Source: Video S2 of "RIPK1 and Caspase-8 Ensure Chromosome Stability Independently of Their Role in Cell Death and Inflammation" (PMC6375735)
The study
The authors ask whether RIPK1 and Caspase-8, proteins known for their roles in cell death and inflammation, have any role in cell division. They use knockouts, RNAi and drugs in several cell types.

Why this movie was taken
To follow mitosis live under drug treatment. Asynchronous human HT1080 cells were pre-incubated for 2 h with 10 nM SiR-DNA (a far-red DNA dye, shown in grey), then treated, here most likely with SM (SMAC mimetic SM-164, an inhibitor of IAP proteins). Single panel; spinning disc confocal, 40x objective, maximum projection of a stack. The paper states one frame every 6 min for 10 h, but also equates 5 h with 90 frames; with 179 frames in the file, the true interval is uncertain. No clock or scale bar is apparent in the supplied frames.

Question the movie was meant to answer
How long does mitosis last in treated cells, and how does the DNA look and behave as they divide?

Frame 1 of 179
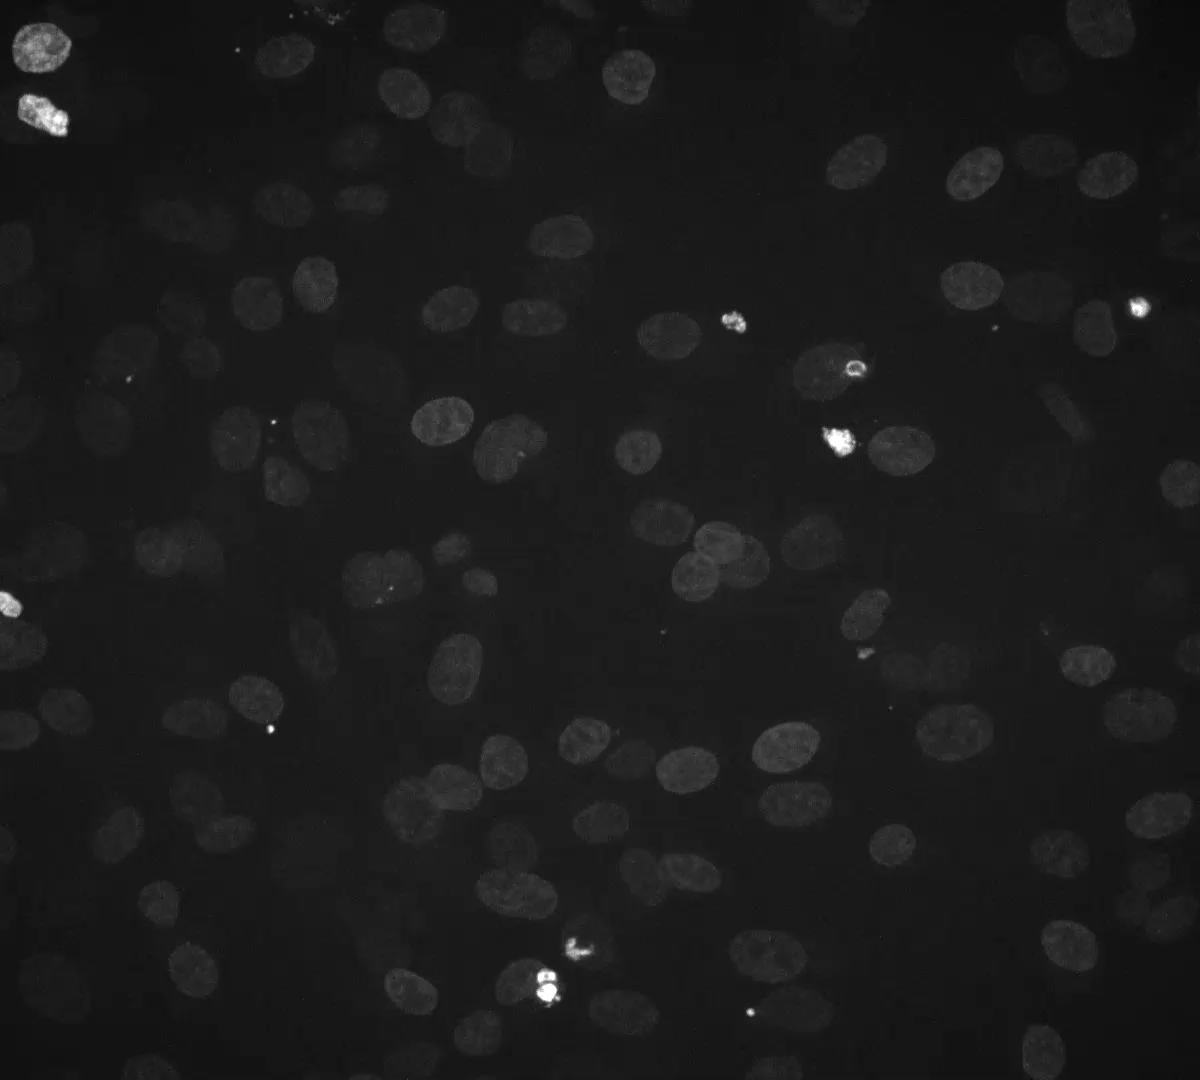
These are human HT1080 fibrosarcoma cells, an asynchronous population in which only DNA is visible through SiR-DNA, so spindles, cell borders and RIPK1 itself must be inferred. At mitotic entry chromatin condenses, the envelope breaks down, and microtubules align the chromosomes on a metaphase plate. The spindle checkpoint delays anaphase until kinetochores are attached, which makes mitotic duration a readout of how well attachment proceeds. SMAC mimetics are known to trigger loss of cIAP1/2, the ligases that ubiquitinate RIPK1, which frees RIPK1 to assemble with FADD and Caspase-8. The experiment asks whether forcing this state, presumably with SM-164 here, disturbs division as well as survival.

At the start nearly all cells are in interphase, with smooth oval nuclei whose faint, dispersed chromatin sits within intact outlines. Some nuclei overlap, probably neighbours crowded together in the projection. A few small, intensely stained clumps and a ring lie between or over the nuclei. Their size and ragged form fit pyknotic remnants of dead cells better than metaphase plates, although one frame cannot exclude a mitotic figure. Two brighter, coarsely textured nuclei at the culture's edge could be condensing for mitosis or dying. No clear metaphase or anaphase is visible, so the drug's effect cannot yet be judged.

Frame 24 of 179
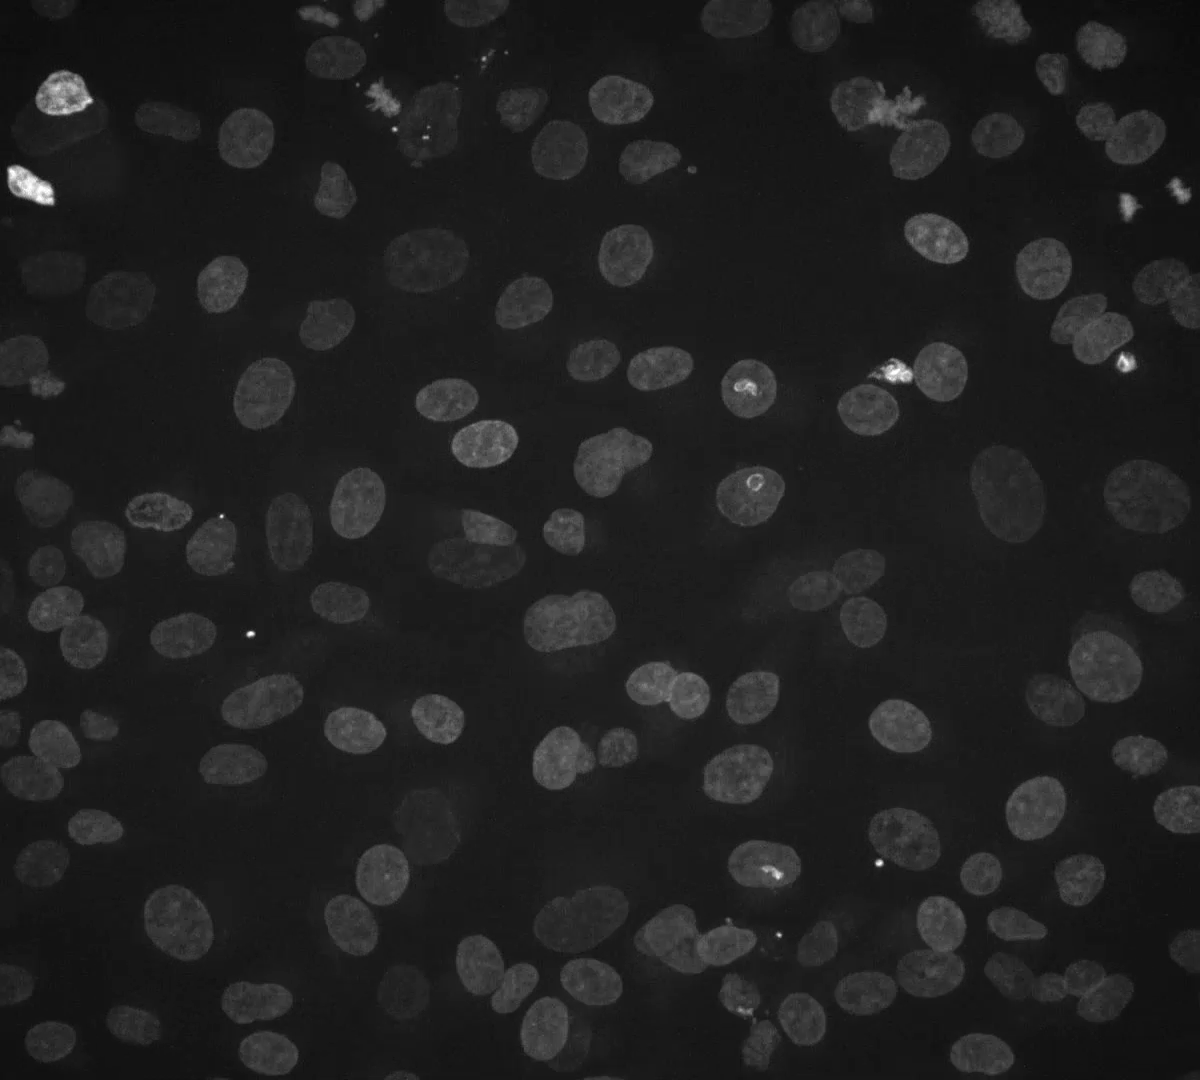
The cells are now cycling through mitosis, and several get past the spindle checkpoint, so the treatment imposes no uniform arrest. Near the middle of the culture, one cell is in prophase at frame 12, aligned on a plate at 13-16 and parted into two masses by 18; its two small nuclei are decondensing now. Prophase to separation therefore takes 6 frames (20-36 min). Cells at the left and right edges condense at 16-17 and part at 22-23, at the same pace. A large upper-right nucleus, coarsely condensed at 20, still shows splayed chromosome arms, consistent with prometaphase.

Segregation is not always clean. In the left-edge cell a clump of DNA lies between the separated sets at 22 and sits beside one daughter at 23-24, as a lagging chromosome or a broken bridge would. DNA alone cannot tell which, or whether the drug contributes.

Interphase nuclei are brighter overall, probably because SiR-DNA is still loading. The two intense edge nuclei never divided, favouring dying cells over mitotic entry. The ring, earlier read as a loose remnant, travels with one nucleus throughout, so it is probably debris adhering to or engulfed by that cell.

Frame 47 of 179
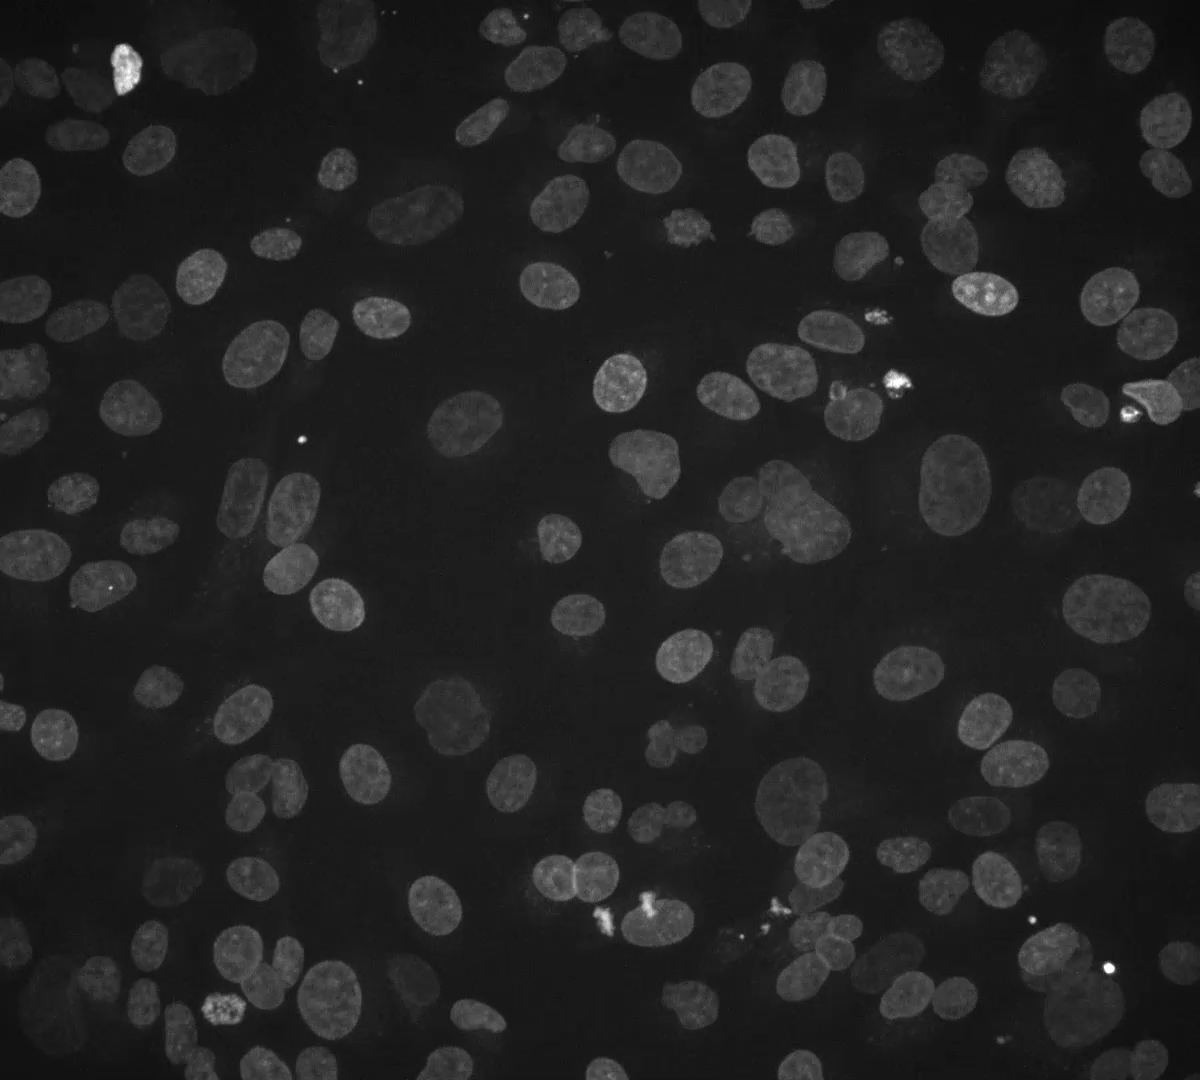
Cells continue to enter and complete mitosis at an ordinary pace, again arguing against a sustained checkpoint arrest. One nucleus toward the left, coarsely condensed at frame 24, forms a plate by 27-28 and parts at 29, 5 frames in all (17-30 min). A separate dot of DNA lies midway between its two sets at 29, probably a lagging chromosome or acentric fragment. In the upper-middle culture, a nucleus condenses at 33, is aligned at 36-38 and in anaphase at 39; its two small, rough-edged nuclei are now decondensing. Low in the culture, another plate holds until 45, opens at 46 and is two compact chromatin masses now. A neighbour, condensed since 44, shows a rosette of chromosomes. Only the large upper-right cell was slower: its plate, formed by 25, opens at 31, 11 frames (37-66 min) after condensation. Cohesin cleavage probably follows alignment promptly in most cells.

The large lobed nuclei simply persist, so whatever division error or polyploidy made them probably predates this interval. Tight groups of small nuclei could be multinucleate cells or crowded neighbours. Bright clumps that overlay nuclei now lie beside them, and the ring has moved to a nuclear edge, supporting extranuclear debris.

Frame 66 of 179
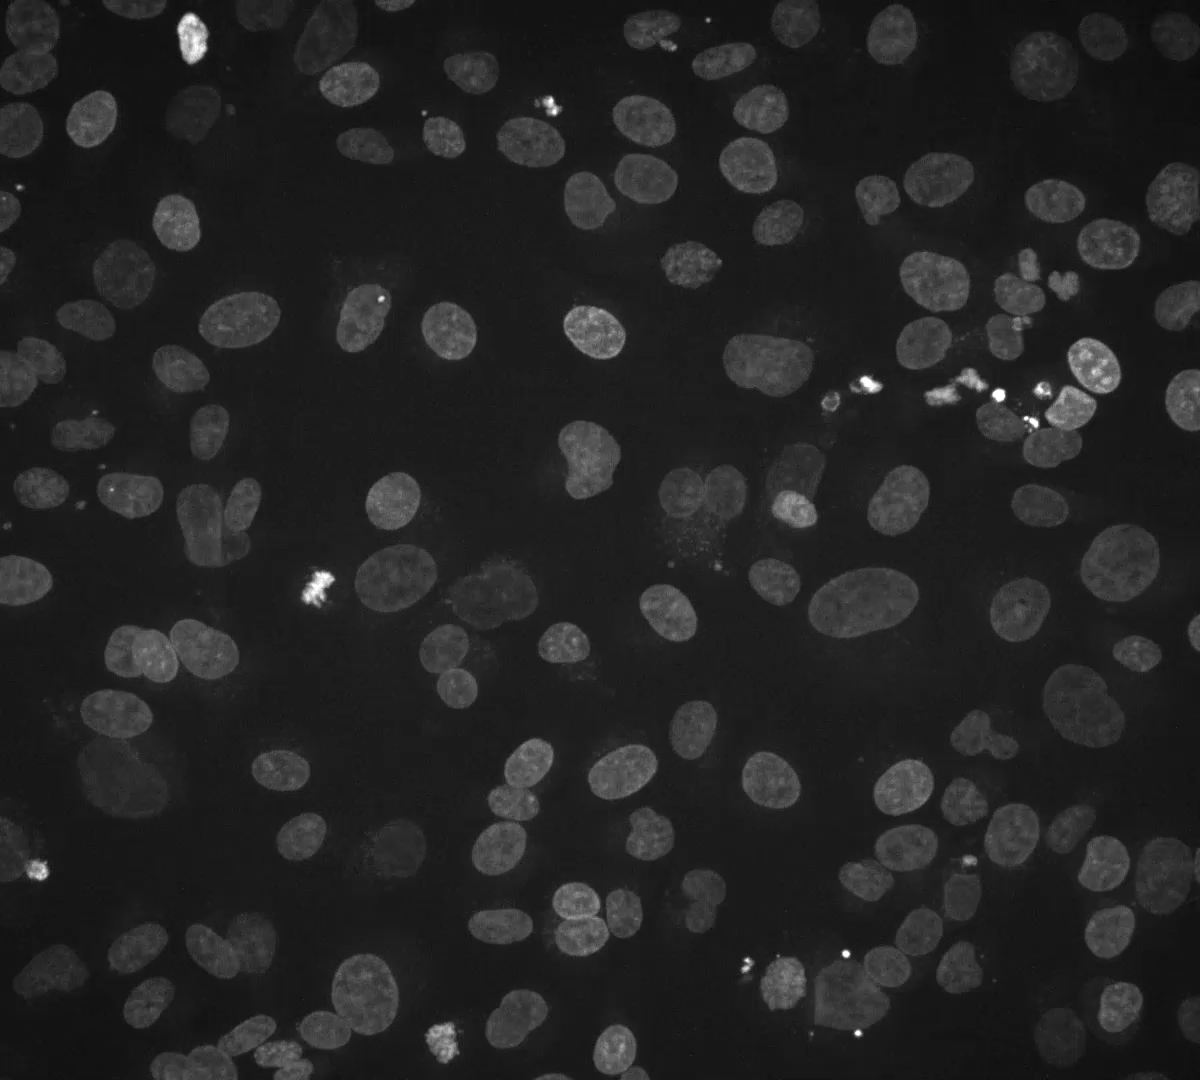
Division timing now differs between cells, and some outcomes look abnormal. One nucleus at the right, interphase-like at frame 57, is condensed by 59 and forms a plate with protruding arms at 61-64, whose chromatin parts at 65. That is 8 frames (27-48 min), so this cell satisfies its checkpoint promptly, although its two sets still touch now. A cell above it, condensed at 57, parts at 63-64. By contrast, an isolated cell at left has stayed condensed and undivided since 57, possibly held by unattached kinetochores.

The cell carrying the ring is in prophase by 50-51 and holds a plate at 54-58, with some chromosomes scattered off it at 57. The ring separates from it, and from 61 its best match is one compact, bright nucleus with no identifiable sister. That could mean failed segregation, early death or a sister hidden in projection.

The earlier reading of straightforward decondensation needs qualifying: one of the rough-edged daughters seen at 47 is still coarse and irregular, suggesting abnormal nuclear reassembly or missegregation. Attributing any of this to the drug requires the control.

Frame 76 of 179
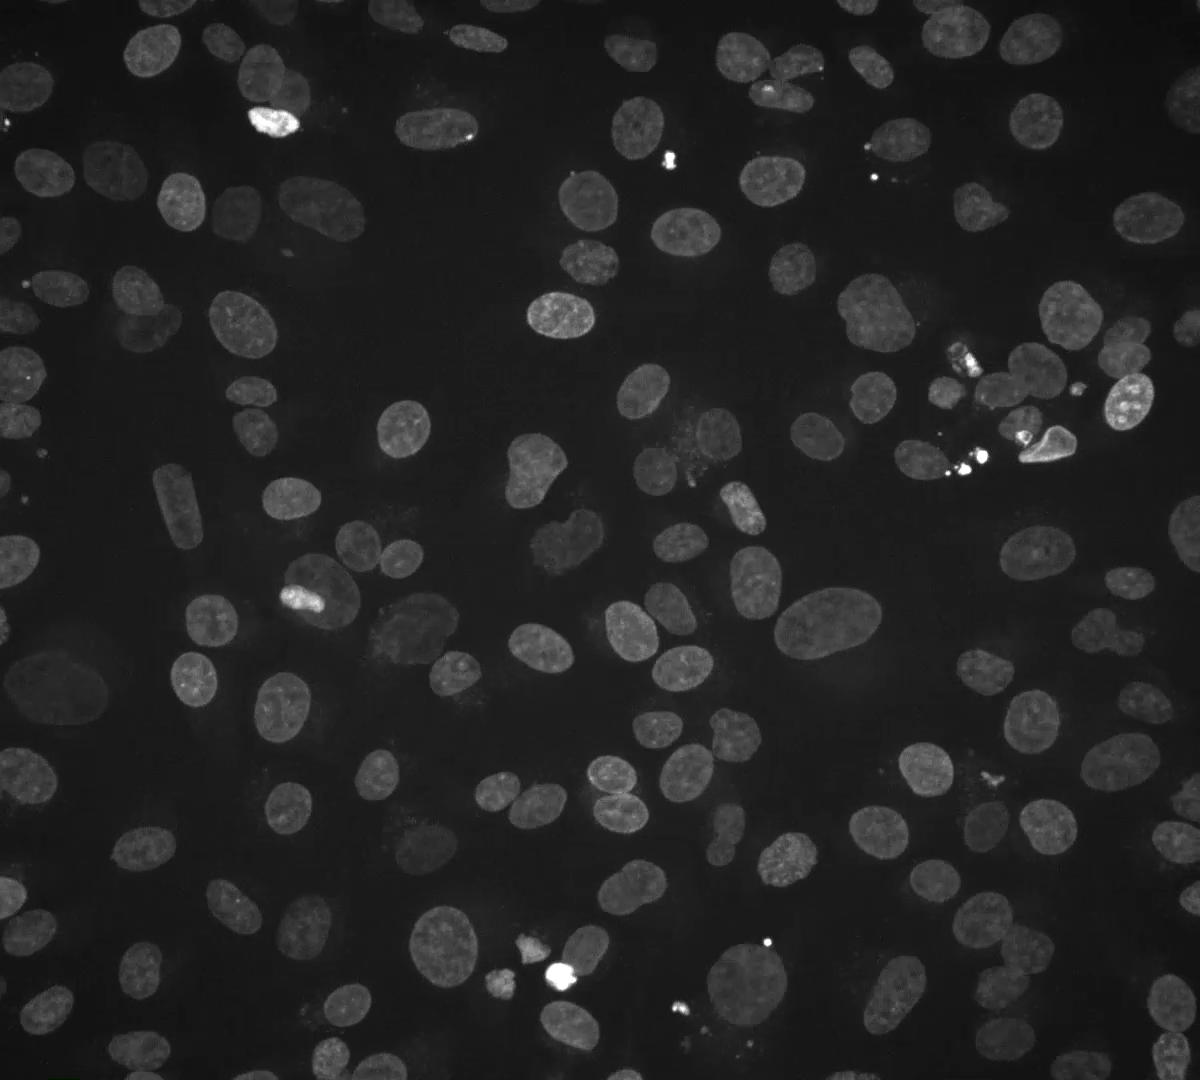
Two mitotic cells reach different outcomes. The isolated left-hand cell, condensed since frame 57, gives no visible pair of daughters: its ragged chromatin tightens through a wedge into one compact mass by about 69-71 and is now a smooth bar overlapping a large interphase nucleus. That could mean mitotic exit without segregation, early death or a persistent edge-on plate, though daughters stacked along the optical axis could also look single. The cell low in the culture does enter anaphase. It condenses at 64-65, holds a plate with long protruding arms through 71, and parts at 73, when several DNA strands run between its two sets. These are chromatin bridges, so its sister chromatids were probably entangled or incompletely resolved. The sets look separate by 74, and it now has two small, angular nuclei. The intensely bright clump beside this pair first appears at 71, probably a dead-cell remnant drifting in.

A granular nucleus in the lower culture remains intact for 10 frames (33-60 min), so its texture does not signal prompt mitotic entry. Two tightly apposed nuclei nearby move and rotate together, favouring a binucleate cell or attached sisters over chance crowding.

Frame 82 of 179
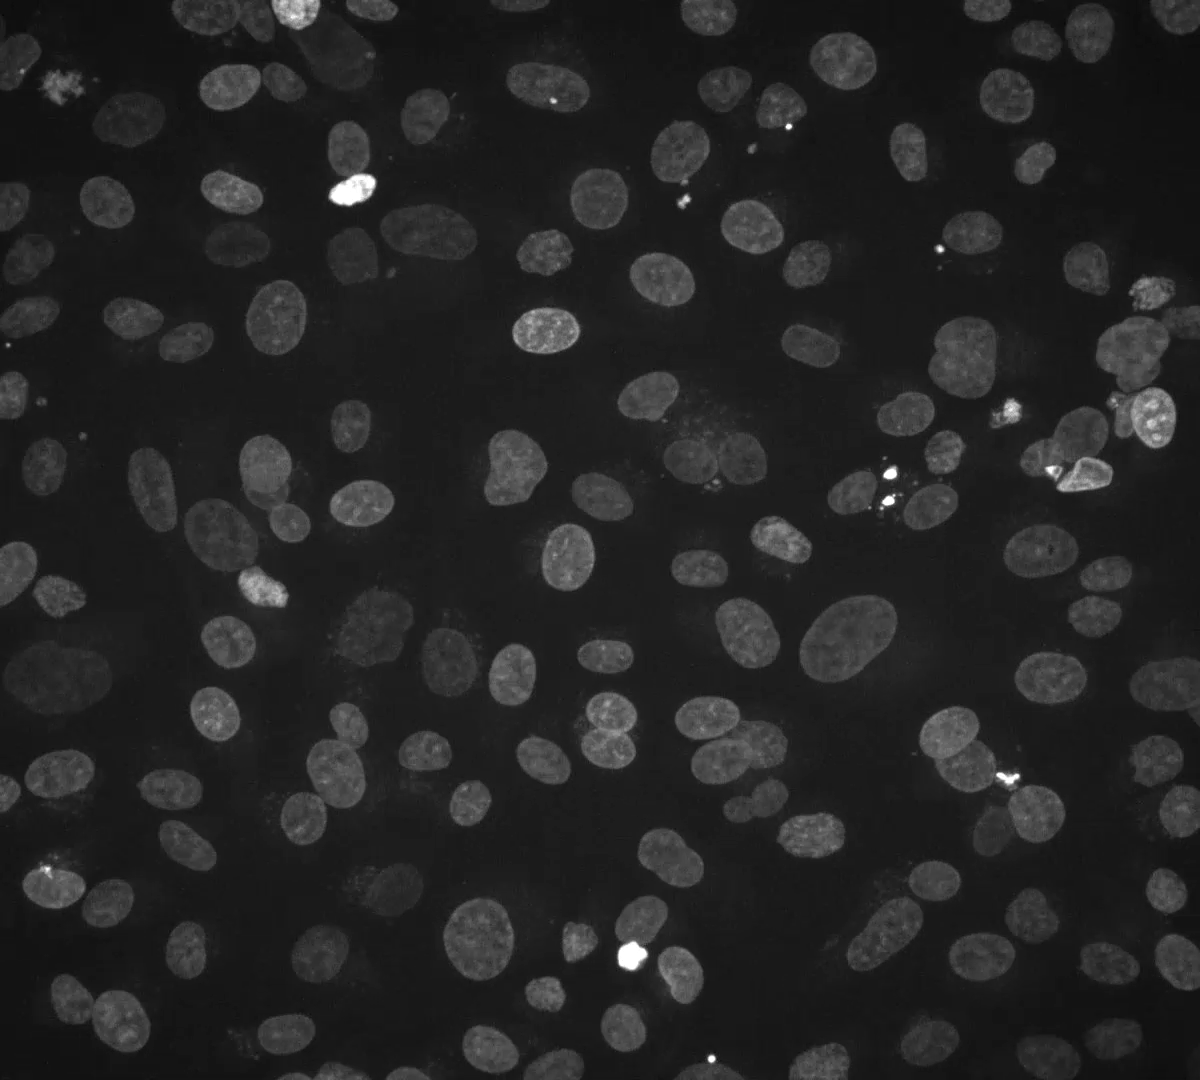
Two cells cross into mitosis while another appears to leave it without visible segregation. At the upper-left margin, a nucleus still enclosed but coarsely textured at frames 80-81 is now a ragged cluster with protruding chromosome arms. Its envelope has therefore probably just broken down, with prometaphase beginning within one or two frames (about 3-12 min). Near the right edge, a nucleus with clumped chromatin at 80 has also collapsed into a compact, bright, irregular mass, so entry into mitosis remains brisk under treatment.

The left-hand cell condensed since 57 loosens from a smooth bar into one broader, dimmer, granular mass beside the large nucleus. Decondensation disfavours a persistent plate or pyknotic death. It suggests slippage or failed segregation, although a hidden sister is not excluded.

The daughters low in the culture have moved slightly apart but remain small and angular, with no strand now resolvable between them. The granular lower nucleus is still intact, and the apposed pair stays together.

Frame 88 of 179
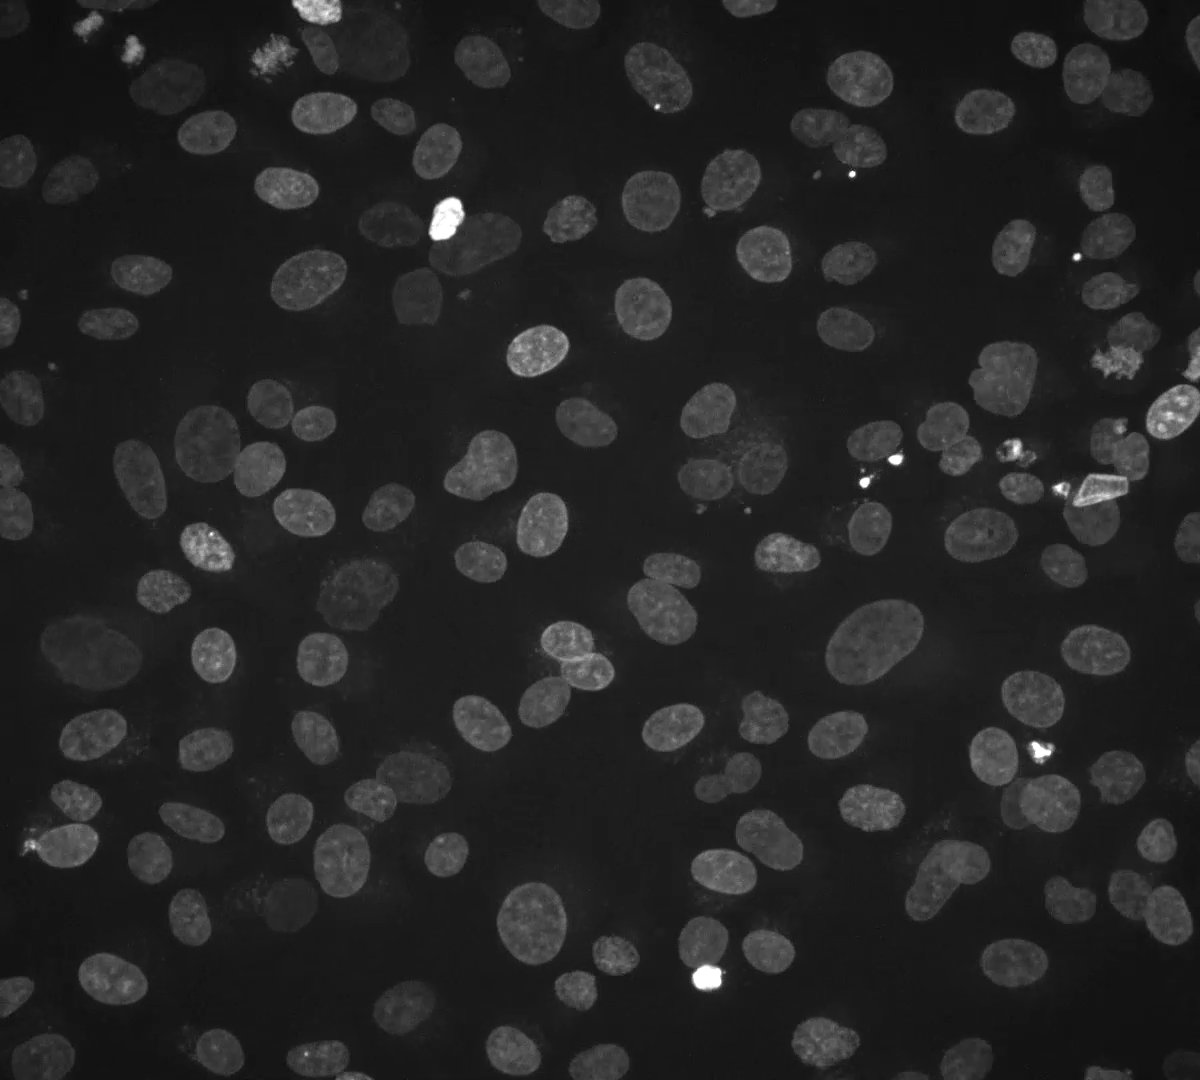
Chromosome alignment and anaphase can still run quickly under this treatment, but not equally in every cell. The upper-left cell in prometaphase at frame 82 gathers its chromosomes into a narrow plate by 85-86, and its sister chromatids part at 87; two compact masses are now well apart with no resolvable bridge. Five frames (about 17-30 min) from ragged cluster to separation suggest prompt checkpoint satisfaction and separase activation. Its neighbour, coarsely condensed but still nuclear in outline at 84-85, is ragged by 86 and now shows radiating chromosome arms, so its envelope has probably broken down. The right-edge cell, already condensed at 82, still has protruding arms and no anaphase; unaligned chromosomes could explain this, though the wait is not yet clearly abnormal.

The left-hand cell condensed since 57 has relaxed into one oval, coarse nucleus. Its summed SiR-DNA signal is about 1.1 times that of its own pre-mitotic nucleus, whereas each daughter of the low dividing cell took about 0.6 of its plate's signal. That makes a hidden sister unlikely and supports mitotic exit with both chromatid sets in one nucleus. The low daughters are somewhat rounder and larger. The granular lower nucleus remains undivided.

